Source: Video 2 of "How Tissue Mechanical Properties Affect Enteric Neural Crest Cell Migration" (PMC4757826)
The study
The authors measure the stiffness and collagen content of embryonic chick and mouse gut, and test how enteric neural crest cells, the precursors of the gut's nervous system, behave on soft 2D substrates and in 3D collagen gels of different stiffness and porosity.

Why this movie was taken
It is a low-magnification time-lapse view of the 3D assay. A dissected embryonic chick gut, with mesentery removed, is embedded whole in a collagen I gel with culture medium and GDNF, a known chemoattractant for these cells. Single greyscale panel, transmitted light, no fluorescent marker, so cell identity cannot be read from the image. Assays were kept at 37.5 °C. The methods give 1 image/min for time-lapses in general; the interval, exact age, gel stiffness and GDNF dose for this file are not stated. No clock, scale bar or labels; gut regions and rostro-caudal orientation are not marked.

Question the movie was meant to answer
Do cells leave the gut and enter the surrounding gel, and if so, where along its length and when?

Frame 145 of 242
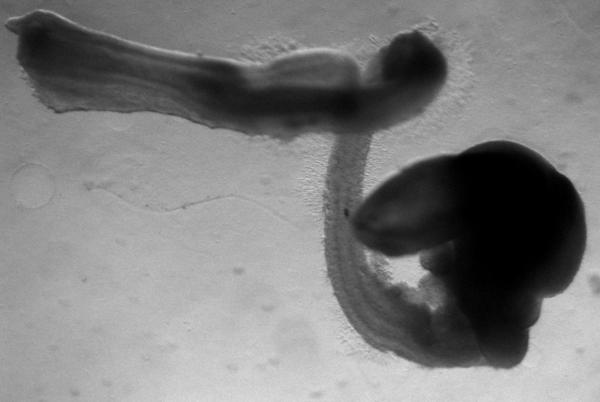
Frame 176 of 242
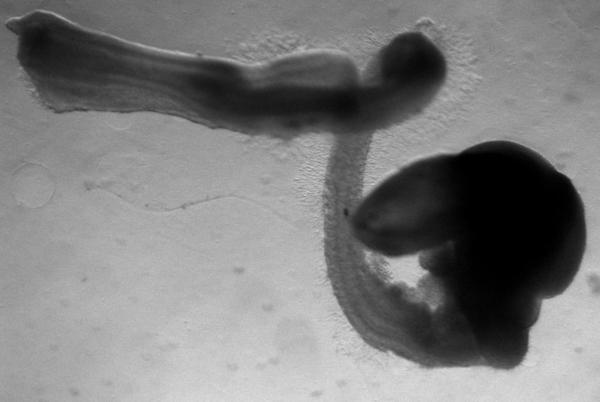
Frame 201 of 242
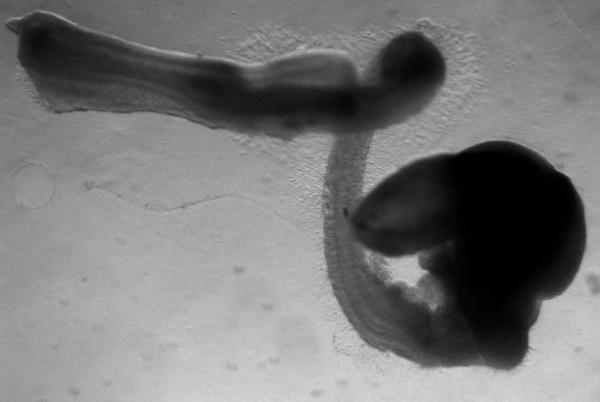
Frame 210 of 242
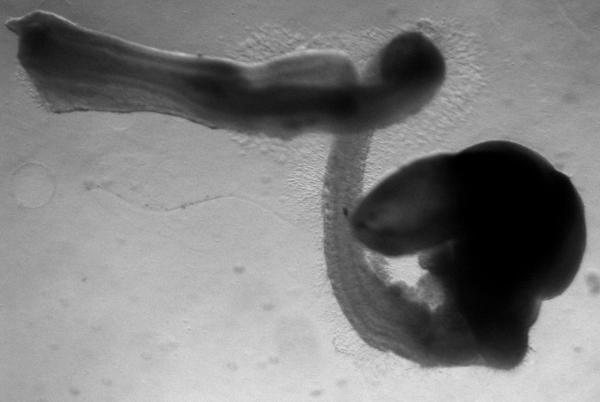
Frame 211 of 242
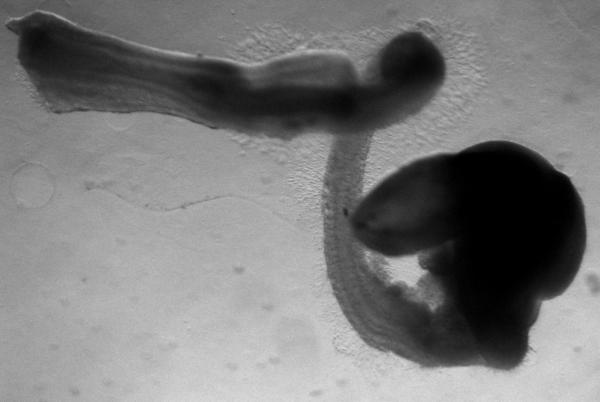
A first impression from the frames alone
The late spikes on the opaque mass may be tethers left by a withdrawing surface rather than outgrowing cells. Seen: in the close-ups the lobe's outer margin draws inward slowly and the notch above it flattens. The few spikes that appear from about frame 186 reach to roughly where the margin lay at the start, and hardly beyond it. Inference: if the surface was bonded to collagen and then contracted, retraction fibres or taut collagen would stay behind as spikes of this length without any cell leaving. The notes read these spikes as delayed outgrowth, so this alternative changes the answer for the opaque mass: it may have released no cells at all. True protrusion while the wall shrinks remains possible, and the displacement is small.

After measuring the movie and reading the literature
Late spikes grow outward; they are not tethers
In one cultured chick gut, the late spikes on the dark lobe extend into the gel past where the surface first lay, while the gel itself moves inward, so they look like late outgrowth rather than threads left by a shrinking surface.

Not shown by anything here: whether each spike holds a cell, and which kind. That needs staining. What can be tested is whether the late spikes on the opaque mass are threads left by a shrinking surface. If so, tips should stay fixed in the gel, stay within the starting margin, and be most common where the surface withdrew most.

The surface does withdraw in places. In a steady field the upper right of the small lobe draws in about 4 px, the outline beside the notch about 7.5 px, and the notch flattens.

The spikes do not behave as tethers. A fringe begins on the lower face near frame 120, earlier than the frame 186 given. By frame 238 all 40 sampled positions on the lower face, and 17-18 of 19 on the lower right, lie more than 2 px beyond the frame-1 margin, against 0 of 59 at frame 118. Six separate spikes can be picked out, and six of six end 5.5-9.5 px beyond it. The margin there had receded at most 1.5-2.5 px, stopped by frame 80-90, and moved back out. On the retracting upper right, 0 of 16 positions pass at the two stricter thresholds.

The gel gives the strongest test. Nine of nine patches beside the lobe move inward by 7-14 px, while three of three patches on a distant ring stay within about 1 px. The fringe advances against this flow. The reader's stated refutation is met.

Some measurements go the other way. The boldest spike lies on the rim of a shrinking ring mark and its end hardly moves from frame 205 to 241; both lower-right spikes share that ring, leaving four clean ones, of which one stalls. The upper lobe also retracted, yet 10-13 of its 98 positions pass the stricter thresholds, mostly through background features. Gel was tracked beside the tips, not at them.

Movie 1 agrees: processes on the margin labelled umbilicus lengthen, and one rounded body lies clear of it, while eight of eight gel patches move towards the tissue. That it is the same structure is inference.

The paper states later rostral departure and ENCC traction, and Figures 6 and 8 show rostral outgrowth. The nearest other study shows beads drawn towards advancing mouse ENCCs.

Verdict, for this lobe in one explant: partial retraction is real, the tether explanation is not supported, and late outward extension is very likely. The result is ordinary for this assay.

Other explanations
1) Retraction fibres or taut collagen left by a withdrawing wall (first reader), about 5% as the main cause. For: real retraction of 4-7.5 px on part of the outline. Against: tips should stay in the gel or move inward with it, stay within the old margin, and be densest where retraction was largest; on this lobe all three fail.
2) Gel compaction or collagen drawn into dark radial streaks, about 5% for the whole fringe, perhaps 30% as part of the bold spike on the ring rim. For: gel really moves inward and the rim converges on the lobe. Against: the bottom fringe advances outward while gel marks go inward. Not excluded without collagen imaging.
3) Focus change or lobe rotation: may explain the small re-advance of the body edge and some diffuse darkening; under 5% for the discrete spikes, which are confined to part of the outline in a stable field.
4) Identity rival within outgrowth: mesenchymal, serosal or vessel cells instead of neural crest. Untested. The paper's own 2D assay shows mesenchymal cells also leaving explants (Fig. 5).

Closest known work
Nearest: PMC4757826 (opened), same movie; states late rostral departure and ENCC traction on the gel; does not treat the opaque mass separately. PMC12876838 (opened, passages): mouse midgut ENCCs in collagen draw beads towards the migration front while finger tips advance, the same pairing of inward gel and outward tips; differs in species, label and gut region. PMC11078555 (opened, passages): spheroids and tumour explants in collagen, matrix displacement measured with cell escape; different tissue. PMC2515305 (search result only): pelvic ganglion explants on collagen. What is left as new: nothing beyond the local timing at this lobe in one explant.

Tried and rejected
First gel-tracking script failed on an unsupported option; replaced by correlation tracking. The 4.75 px shift in the upper right was suspected as camera drift, but the left background is still, so it is local gel movement. The automatic ring-rim position at frame 6 (526) is a misdetection. The non-contiguous 0.04 front on the lower right picks up the ring rim (median 9-13 px from frame 145), so contiguous tips are used there. Darkening 12-22 px off the upper lobe comes from background features, but the 10-26 of 98 positions it yields are reported. Of the automatic peaks, one on the lobe's upper right (532,340) and two on the upper lobe, (579,278) and (582,273), gave no gradual tip and are not counted as spikes; (552,297) gave a slow rise to +3 px and is reported as counting against a clean contrast. The automatic Movie 1 texture front gave false values before frame 125, so panels and kymographs were used; Movie 1 body-edge values are unusable because brightness changes. No micrometre scale or clock was assigned to Movie 2.

